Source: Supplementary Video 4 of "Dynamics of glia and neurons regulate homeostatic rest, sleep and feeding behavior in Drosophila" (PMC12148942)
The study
The authors use two-photon imaging over many hours in head-fixed adult female Drosophila walking on an air-supported ball in virtual reality, to follow calcium in glia and neurons alongside behaviour.

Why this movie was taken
It is one of six example recordings (fly 4). Ensheathing glia express the calcium sensor jGCaMP8m (56F03-GAL4; brighter when calcium rises). Top: clock in hours, minutes, seconds. Left: raw imaging data in red (1 s average, recorded every 1 min) of a region with the ellipsoid body (EB) and fan-shaped body (FB); the arc on the ring is the stripe orientation relative to the fly (blue by day, gray by night; head points up). Right: side view of the fly on the ball, with the automatic behaviour label. Bottom: ball velocity, classified behaviours and ΔF/F (EB green, FB blue) over 42 h, with 12-h day (white) and night (gray). A robotic feeder typically fed flies every 4 h for 2 min. No scale bar.

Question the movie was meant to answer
How, if at all, does calcium in ensheathing glia of the EB and FB vary with behaviour and time of day?

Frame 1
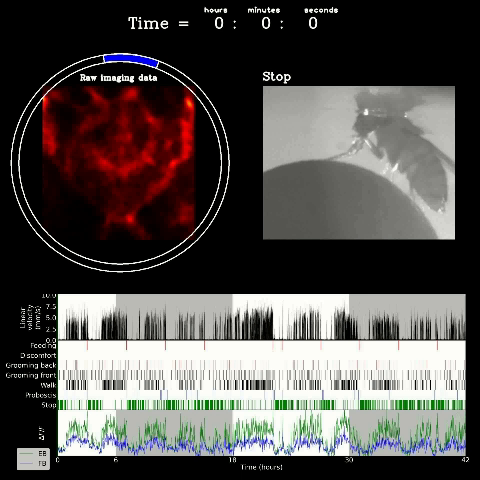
Ensheathing glia wrap the compartments of the fly's central complex, so their jGCaMP8m signal traces sheaths rather than neurons: a ring-like border around the EB, with its dimmer interior, and brighter strands and sheets along neighbouring neuropil. In other work, EB neurons carry head direction and, like some FB neurons, take part in sleep control. Ensheathing glia act as barriers, clear debris and help handle transmitters and metabolites, and they have been linked to sleep need. Their calcium could therefore report local neuronal activity, neuromodulators or metabolic load, perhaps accumulating over minutes to hours. Imaging across day, night and scheduled feeding tests whether it follows behaviour, the clock, or both.

Now the fly is awake or resting in daytime, standing on the ball and scored "Stop"; one still frame cannot tell sleep from quiet wakefulness. The glia are probably near baseline, since both ΔF/F traces begin low. The bright sheath edges alone do not show high calcium, because membrane density and expression also set raw brightness. The full-recording plot already shows slow, parallel EB and FB rises, larger in the EB, that broadly accompany walking in day and night and fall during long stops. This suggests behaviour matters more than light phase, but does not establish cause.

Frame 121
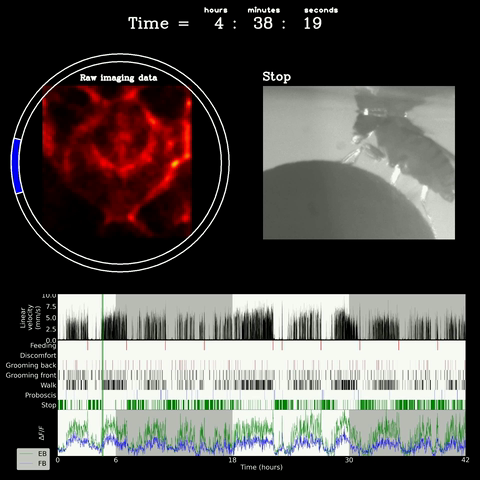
The ensheathing glia have completed one slow rise and fall in calcium and now appear to be starting another. During the first five minutes the fly stayed still, and the sheaths changed little. The plot then shows EB and FB ΔF/F climbing together over roughly two hours of intermittent walking, and falling during the long stop that follows a feeding near hour 3. All of this happened in daytime, so the light phase alone cannot explain it.

The fly was walking a few seconds ago and is now scored "Stop" with raised abdomen and spread legs, so this is a pause in activity, at the onset of a long walking bout. The EB border and interior and the neighbouring strands are all brighter than at the start, by roughly a fifth to a half. Because they brighten together, rising calcium explains this better than a focus shift, which would tend to dim some parts as it sharpened others. Such slow changes suggest that the glia integrate neuronal, neuromodulatory or metabolic demand. Feeding could also contribute to the fall, for instance by promoting rest.

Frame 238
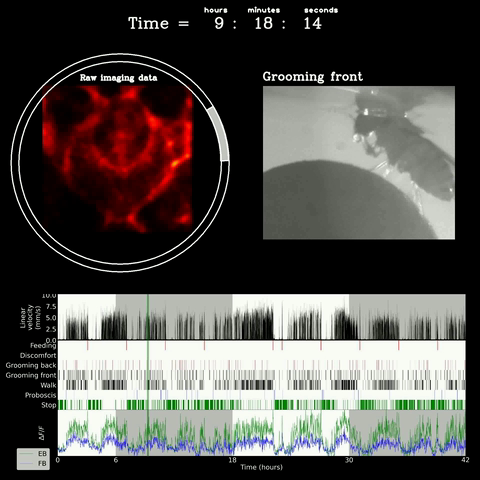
The ensheathing glia have gone through a second slow calcium cycle and, by the plot, are partway into a third, this time at night. EB and FB ΔF/F climbed together during the long walking bout that began near hour 4.6. The signal stayed raised after night began at hour 6, then fell around hour 7, when a feeding was followed by prolonged stopping. It recovered as walking resumed in the dark. Lights-off therefore did not by itself bring calcium down; the fall fits rest better, although feeding again coincides with it.

The fly is now bringing its forelegs to its head to groom, so it is awake. Early in this interval it switched between walking, grooming and a brief pause, and the EB interior dipped by about a tenth through a minute of grooming before recovering with walking. The glia may therefore also follow activity from minute to minute, on top of the slow integration, though tissue movement could add to so small a change. The EB is now somewhat dimmer than at hour 4.6 but still brighter than at the rested start, as expected of a partly raised level.

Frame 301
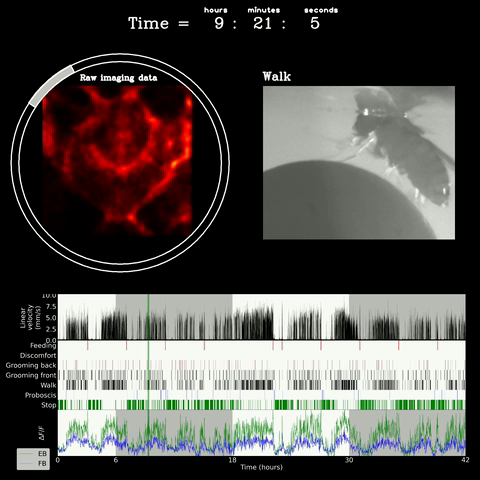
The ensheathing glia brighten slightly as the fly turns from grooming to walking. The fly grooms its forelegs and head for about the first minute, then walks for about a minute, grooms its back and pauses for nearly half a minute before walking again. The EB interior gains about a tenth in the first images after walking begins and slips back with the back grooming and pause. This could be a small calcium rise tied to arousal or neuronal demand while the fly moves. Part of the EB border first changes the other way, so a tissue shift contributes and the rise is uncertain.

The walking also includes turning: the stripe barely moves during grooming, then swings widely around the fly. In other work, EB compass neurons shift a local peak of activity around the ring as heading changes. Here, no bright sector of the glial border follows the stripe, so the sheaths probably pool activity or chemical signals across the ring rather than encode direction. Sparse sampling could still miss brief local transients. Being awake at night, the fly remains in the active phase of this cycle.

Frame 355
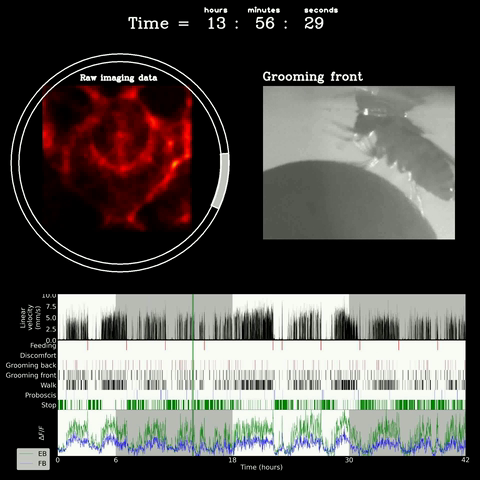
The ensheathing glia have come down from the night-time calcium rise seen near hour 9 and, by the plot, have since gone through a smaller, more broken cycle. EB and FB ΔF/F stayed raised during walking until about hour 11, fell as stopping became frequent, then partly recovered with intermittent walking, all in darkness. This further separates the calcium from light phase. The fall again follows a scheduled feeding, so satiety and rest remain entangled.

In the first two minutes the fly walked, with a brief bout of back grooming, and turned enough to carry the stripe around much of the ring. No sector of the border followed it, strengthening the case against a heading code.

The fly is now awake, grooming its forelegs and head, and the EB interior is dimmer than during walking at hour 9 but much as it was during grooming then. What the fly is doing at the moment may therefore explain the raw difference as well as recent rest does; the plot is the better guide to the slow decline.

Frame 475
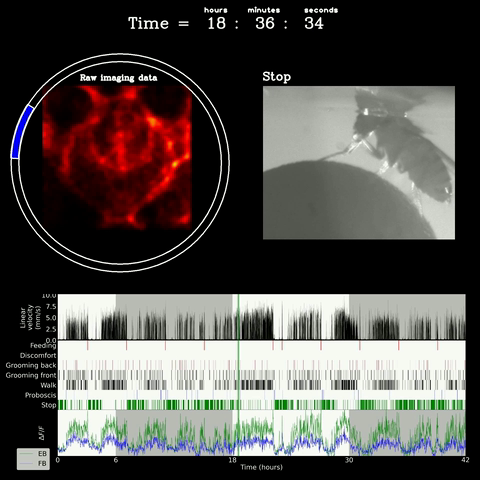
The ensheathing glia have left the low state of hour 14 and, by the plot, are climbing into a new calcium rise just after lights-on at hour 18. EB and FB ΔF/F first sank to a minimum near hour 14.3 as the fly stopped, with no meal until hour 15, so feeding is not needed for a fall. Three short night-time rises followed, each with a spell of walking. Walking was already returning before dawn, so light is not needed to start the activity, though it may strengthen it.

At first the fly mostly groomed for about three minutes, then walked for nearly two. As it walked, the EB and surrounding sheaths brightened together by roughly a tenth, then had partly faded by the last image. This probably reports a brief calcium rise with locomotion, although movement of the tissue could contribute.

Now it is scored "Stop" at 18:36, yet the EB interior and midline are brighter than during that walking. A brief pause evidently does not reset the glia, as expected if recent wakefulness has raised their calcium. The EB border is no brighter, so a tissue shift probably adds to the difference.

The stripe lies almost where it did when the fly was walking at hour 14, so heading is unlikely to explain it.

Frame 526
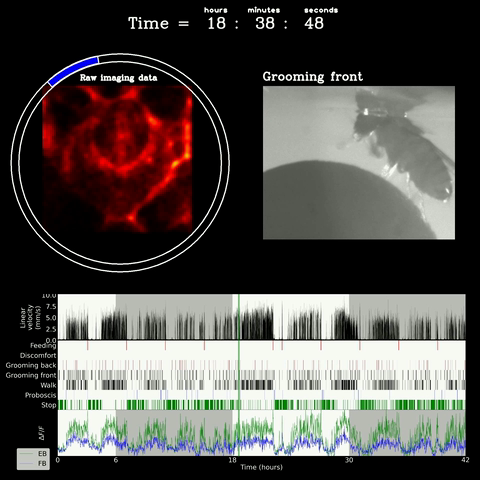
The ensheathing glia show no clear overall rise or fall in calcium over these two minutes, although the fly is awake and changing action repeatedly: it walks, grooms its forelegs and head, walks for most of a minute, grooms again, pauses, and walks once more before another bout of grooming. The plotted ΔF/F also shows no lasting step at this point, so these pauses and grooming bouts seem to be absorbed into one longer active state, as expected if the glia pool neuronal or metabolic demand over time.

The sheaths change unevenly. The lower EB border becomes more continuous and a lateral strand brightens, while the EB midline and the strand on the opposite side fade. Such opposing changes more likely reflect a slight shift of the imaged plane than a calcium wave. This weakens my earlier reading of the brighter EB interior at 18:36 as built-up calcium; the hours-long plot is the better evidence.

The stripe moves widely as the fly turns, yet no bright sector of the border follows it, again arguing against a heading signal.

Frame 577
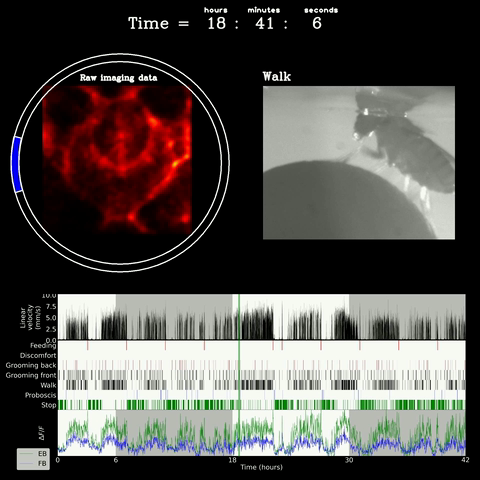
The ensheathing glia hold their calcium nearly steady while the fly stays awake, going from foreleg and head grooming to a pause of about 40 s, back mostly to grooming with short walks, and then to walking. The EB border and the lateral strand change only slightly and not in step with these actions. The brief pause brings no visible dimming, unlike the hour-scale falls during long stops. Whatever lowers the signal fully therefore probably needs sustained rest, as expected if neuronal or metabolic demand is pooled over time.

The fly also turns, carrying the stripe from ahead toward its side, partly back and then to the side again, without a bright sector moving along the EB border.

A new glial image appears about every half minute, so five samples cover this interval but only one falls inside the pause. The plotted EB trace is jagged, leaving room for faster fluctuations, though noise or movement could also produce them.

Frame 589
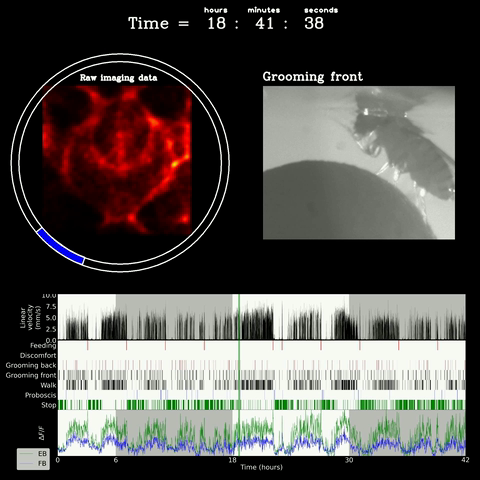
The ensheathing glia show no clear calcium change over this half minute, while the fly stops walking, grooms its forelegs and head, pauses for a moment and grooms again. Only one new glial image arrives, near the end. In it the lower EB border and midline are slightly dimmer and the lateral strand is about the same, a difference no larger than noise or a small tissue shift could produce. A single sample cannot show whether the glia responded to the switch from walking to grooming.

The fly's behaviour is much faster than the glial sampling. Its heading changes mostly in the first few seconds, as walking ends, carrying the stripe from its side toward its rear, and again around the pause. EB compass neurons would probably update during such turns, but the new glial image shows no matching bright sector. The fly remains awake in its active phase, so this interval adds little to the hours-long link between activity and glial calcium.

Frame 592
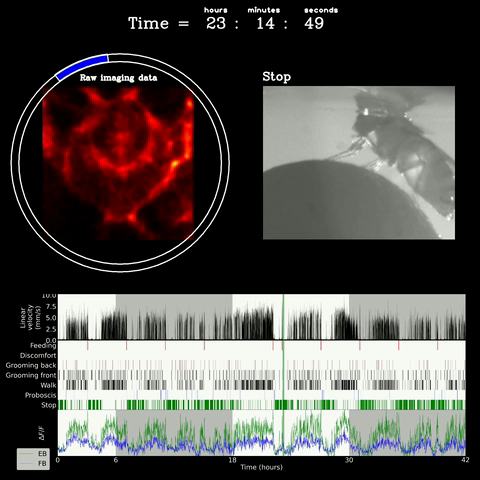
By the plot, the ensheathing glia have passed through a long daytime calcium plateau and then a steep fall. EB and FB ΔF/F stayed high through nearly four hours of intense walking, then dropped together around hour 22, when a feeding was followed by prolonged stopping. All of this happened in the light, so day does not by itself keep calcium high. A plateau rather than an endless climb suggests that buildup and clearance can balance during wakefulness.

A second feeding near hour 23 coincides with a brief ΔF/F peak inside the trough. Feeding therefore need not lower glial calcium directly; arousal or movement probably raised it briefly before rest resumed.

The fly now stands still, its abdomen pale and swollen, probably with food, and may be resting or asleep after the meal. The sheaths are not clearly dimmer than during the walking phase, and the lower EB border is even more continuous, so a shifted imaging plane may mask the change. The fall rests on the plot.

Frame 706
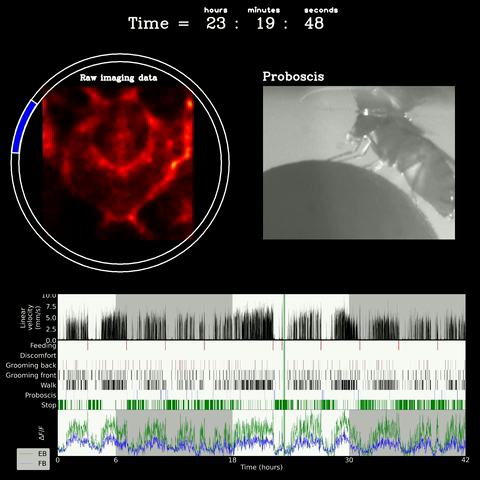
The ensheathing glia are settling in the low part of their calcium cycle while the fly rests. By the plot, EB and FB ΔF/F have returned toward their minimum after the small peak that accompanied the meal near hour 23. Across ten glial images the EB interior fades slowly, by about 5%, while its border stays level. A little calcium may still be clearing, though slow tissue drift could do the same; most of the decline came earlier in this rest.

The fly is scored "Stop" for nearly five minutes, close to the five-minute immobility criterion commonly used for fly sleep, though nothing here tests its responsiveness. It is then scored "Proboscis" twice about 10 s apart, with no feeding marked at this time. In other work, rhythmic proboscis extensions mark a deep sleep stage but also sometimes occur awake (PMC12188248), so these could equally be post-meal movements. The glia show no obvious response to them.

The stripe drifts slowly from near ahead to the fly's side without walking, probably through slight leg shifts or passive ball rotation, and no glial sector follows it.

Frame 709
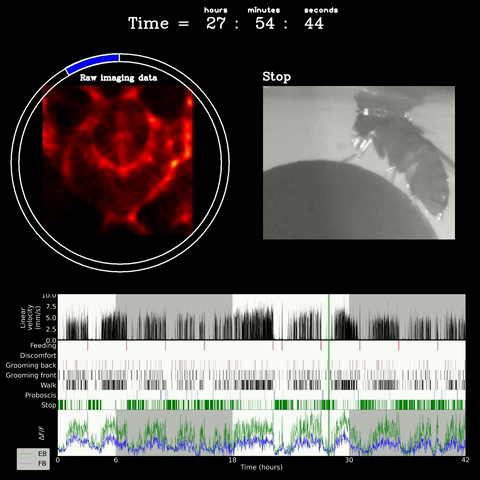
The ensheathing glia have gone through another full calcium cycle in daylight and are low again. By the plot, EB and FB ΔF/F climbed together as walking resumed near hour 24, stayed raised for about three hours, and fell after hour 27 when a feeding was followed by a long stop. A brief EB peak again coincides with the feeding itself, so the meal probably rouses the fly before the rest that accompanies the decline.

The fly is now scored "Stop", and its EB border closely resembles that of the rest period at hour 23, with slightly dimmer tissue below it. The glia thus return to a similar low state after a second bout of activity, as expected if rest allows recovery from accumulated demand, though feeding remains a confound.

Just after 23:19:48 the fly visibly extended its proboscis, so that label marked a real extension; whether it was asleep remains unknown. The glia showed no matching flash, but sampling was too sparse to exclude one.

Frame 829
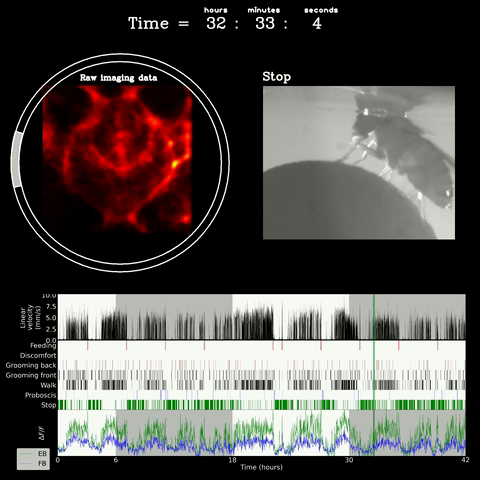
The ensheathing glia have gone through another calcium peak and fall, and by the plot are just leaving the low point before a new night-time rise. EB and FB ΔF/F climbed together during intense walking from about hour 28.5, peaked before lights-off at hour 30, then declined. The decline begins near lights-off while walking was tapering, before the feeding around hour 31. That meal therefore probably did not start it, though the meal and the long stop that followed may have deepened it. Darkness could have contributed here, but the rise that follows also occurs in the dark, so darkness alone does not hold calcium low.

From 27:54:44 the fly was scored "Stop" at every sampled moment for just over five minutes, long enough to meet the usual immobility criterion for fly sleep, and the sheaths stayed steady, as expected once calcium is already low. The fly is again scored "Stop", now with its abdomen lifted and legs extended. The EB interior and midline are brighter than in that rest while its border is slightly dimmer, which a tissue shift could explain, so the raw image does not establish a new rise.

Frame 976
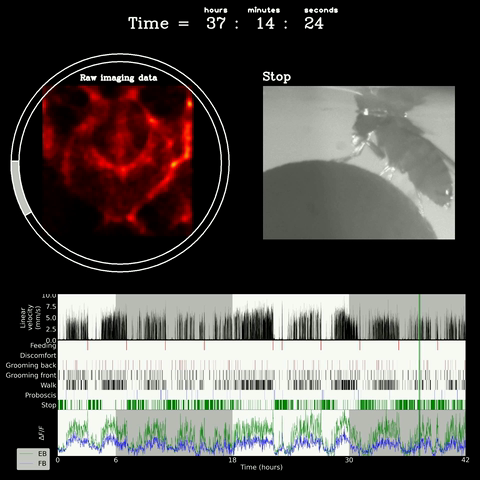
The ensheathing glia have gone through another calcium rise and fall wholly at night and, by the plot, are climbing again. EB and FB ΔF/F rose together over about two and a half hours of walking, then dropped soon after hour 35 as the fly fed and stopped. A full cycle without a light change strengthens the link to activity and rest, but the meal again coincides with the fall. From about hour 36.3 both traces recover as walking returns in bouts among frequent stops. Probably each bout adds some neuronal or metabolic demand, and each rest relieves part of it.

Early on, the fly turned briefly, groomed its forelegs and head for about three minutes, then walked and stopped by turns, bringing the stripe ahead and on to its side. The EB was only slightly dimmer during the grooming than before and after it.

Now the fly has been scored "Stop" for over a minute. Its EB midline is dimmer than at 32:33 but a lateral strand is brighter, so a tissue shift contributes. The stripe creeps steadily from the fly's side toward its rear during this stop, so slow ball drift or small leg adjustments, not a turn, move it.

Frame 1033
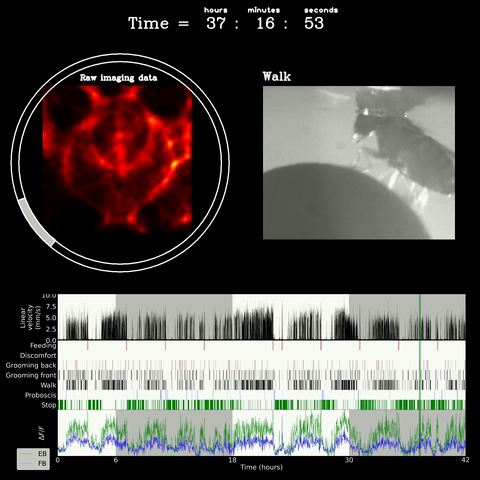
The ensheathing glia probably raise their calcium as the fly ends a pause and starts walking in the dark. The fly had been scored "Stop" since at least 37:13, about three and a half minutes, which falls short of the usual sleep criterion although the start of the stop was not recorded. Near the end it begins to walk, with its body raised and its legs moving.

In the first glial image after walking starts, about ten seconds later, the EB interior, midline and lower border, the dim tissue beyond the EB and several strands all brighten together, by roughly a fifth to a third in and around the EB. During the pause the border and midline had changed in opposite directions, as a tissue shift would do. This joint rise looks different and fits calcium driven by arousal or renewed neuronal activity, although the outer lateral strand does not change and brain movement at walking onset could contribute. So fast a change suggests that the glia can also respond within seconds, besides their slow cycles.

The stripe creeps toward the fly's rear during the pause, then swings widely once walking begins. No bright EB sector follows it.

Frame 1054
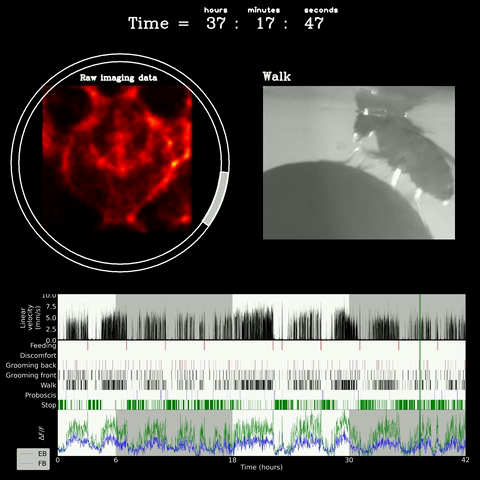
The ensheathing glia keep the raised signal that appeared at walking onset. The one new glial image arrives about half a minute later, while the fly is still walking, and in it the EB midline, border and interior and the dim tissue beyond the EB all remain well above their level in the preceding pause. Two consecutive images therefore support a real calcium rise sustained by locomotion, probably through arousal or neuronal demand, although a shift held throughout walking is not excluded. The rise does not keep climbing, so a short bout seems to bring the glia quickly to a plateau.

The fly then stops, with its forelegs already lifted, grooms its forelegs and head, and resumes walking. No glial sample follows these switches yet. The fly turns widely while walking, carrying the stripe from behind to ahead and back within seconds, but the stripe only creeps once it pauses and grooms. EB compass neurons would probably update during such turns, yet the single new glial image shows no bright sector near the stripe.

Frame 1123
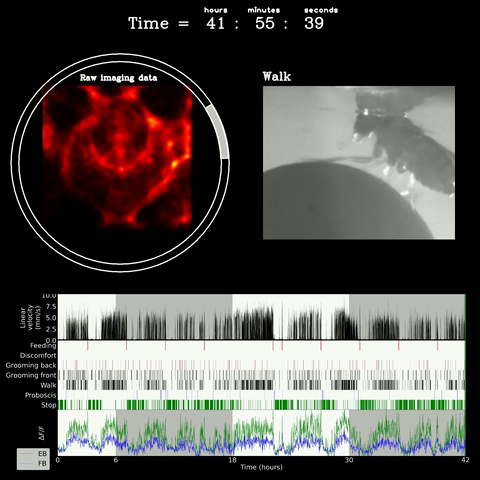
The ensheathing glia end the recording still following the fly's activity in the dark. Soon after 37:17:47 the glial signal fell back to its level before that walking bout, so the rise was brief. By the plot, EB and FB ΔF/F then stayed raised until about hour 38.5 and dropped steeply as the fly stopped, half an hour before the next meal, so a fall does not need feeding. They peaked briefly with the meal near hour 39, when the fly also moved, and rose again for much of the last two hours.

In the last minutes the fly is awake, passing from back grooming through a pause to foreleg and head grooming, then walking, pausing and walking again. The EB border and the strands beside it brighten by about a sixth or more as it begins to move, and the EB interior gains about a tenth. This probably is a small calcium rise with activity, though a tissue shift may add to it. The stripe swings from behind to ahead to the side without a matching bright sector.

Over 42 hours, calcium cycles recur in both light and dark, so sustained activity and rest explain them better than time of day, without proving cause.

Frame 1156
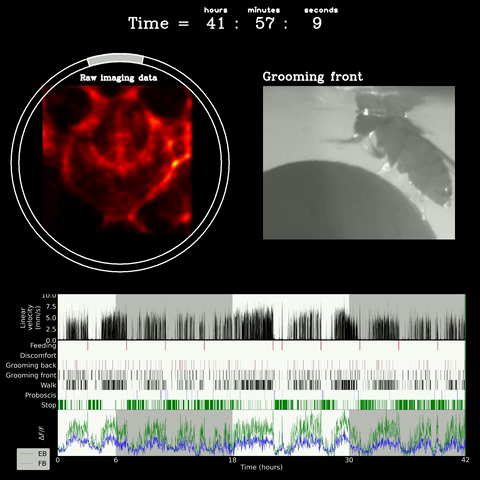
The ensheathing glia stay bright while the fly keeps moving and dim slightly as walking gives way to grooming and pauses. The fly walks, stops briefly, walks again with bouts of back grooming, then grooms its forelegs and head, pauses twice around a short walk, and finally grooms again. The EB interior and midline are still raised in the first of three new images and fall by about a tenth over the next two. Ebbing calcium with ebbing activity fits this. The lower EB border dims earlier and becomes more diffuse, and the lower edge of the imaged tissue extends further, so a small tissue movement also plays a part.

The fly turns strongly, carrying the stripe from one side past ahead to the other side, through the rear and back to ahead, more than a full circle in about a minute and a half. EB compass neurons would be expected to follow such a turn, yet no bright sector travels around the glial border. With only three glial samples, this adds modestly to the link between glial calcium and activity.

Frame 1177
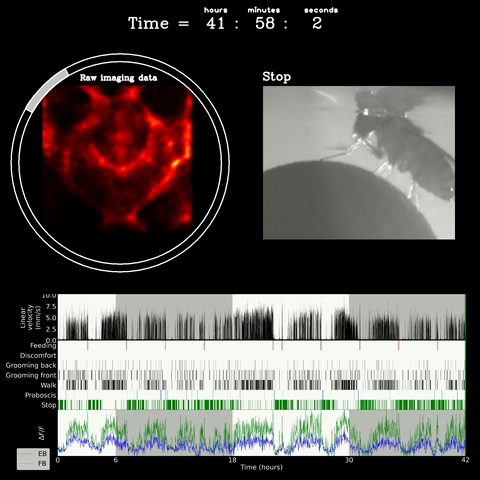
The ensheathing glia show no clear calcium response as the fly grooms its forelegs and head for most of a minute and then pauses with its forelegs back down near the ball. One new glial image arrives, during grooming and before the pause. In it the lower EB border is brighter and more continuous, but the outer strand on one side fades, the opposite edge strengthens and the lower tissue outline draws in slightly. These mixed changes best fit the tissue moving back after its last shift, although a small local calcium rise at the EB border cannot be excluded.

The stripe swings from ahead to the front-side in the first few seconds, then barely moves, as expected once the forelegs leave the ball to groom. EB compass activity can sit at an arbitrary offset from the stripe, so my earlier point that no bright sector lay near it was weak evidence; only a sector moving with turns would count, and one sample cannot test that.

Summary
Ensheathing glia wrapping the EB and FB showed slow, recurring calcium cycles, reported by jGCaMP8m. In the plotted ΔF/F, both regions rose together over hours of walking, more strongly in the EB, and fell during long stops. Rises spanned about hours 1–3 and 4.6–7, then followed in the dark around hours 9–11, with smaller ones until dawn. The longest high state lasted from about 18.5 to 22 h; calcium then fell steeply as the fly fed and stopped. Further cycles peaked near hours 26, 29.5 and 34, then shorter ones near 38 and 40.7. The plateau suggests that buildup and recovery can balance during wakefulness.

The raw images also hint at a faster component. Within most of the short active stretches, the EB and surrounding sheaths were about 5–10% brighter after recent walking than after grooming or pausing; the clearest case, at 37:16, rose by about a fifth within seconds of walking and was gone a minute later. Brain movement during walking could contribute, and the same link was weak in one other fly's recording and not detected in two. The sheaths also shifted unevenly from tissue movement, so the slow cycles rest on the plot. The glia probably integrate neuronal, neuromodulatory or metabolic demand; in other work, glia of several types have been linked to sleep regulation (PMC11893543).

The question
Largely, for behaviour. Calcium is higher during periods rich in walking and lower during prolonged stopping, in both EB and FB. Light phase does not set the level: calcium rises and falls within the night (hours 31–36) and within the day (hours 18–24). Time of day may still act indirectly by timing activity. Most large falls coincide with meals, but those near hours 14 and 38.5 came with stopping before the next meal, and the decline near hour 30 began before one, so rest can suffice. No bright sector of the EB border followed the stripe. "Stop" is not proven sleep, this is one fly, and correlation cannot show cause or distinguish sleep need from activity.

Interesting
1. No feeding is marked between about hours 15 and 22, so a meal expected near 19 seems missing. The longest walking bout and plateau fall in this gap and end with feeding; by 23:14 the abdomen is swollen. Hunger may prolong activity and glial calcium. The timing is clear, the cause uncertain. Test by randomly omitting meals, or offering non-nutritive sugar.

2. Brief calcium peaks, strongest in the EB, accompany meals near hours 23 and 39 while calcium is otherwise low, and EB spikes mark several other meals just before the fall. The fly also moves at both, so arousal, taste, locomotion or movement artefact could explain them. In other work, meals can be arousing or sleep-inducing depending on the amount eaten (PMC5119887). Confidence is moderate in the peaks, low in their cause. Test with faster imaging, a calcium-insensitive reference fluorophore, and water or empty-feeder controls.

3. Strong walking and calcium rises precede lights-off in both cycles (about hours 4.6 and 28.5), suggesting that the clock drives the glia through evening activity. Two cycles give low confidence. Test in constant darkness and in clock mutants, and by keeping resting flies awake at matched clock times.

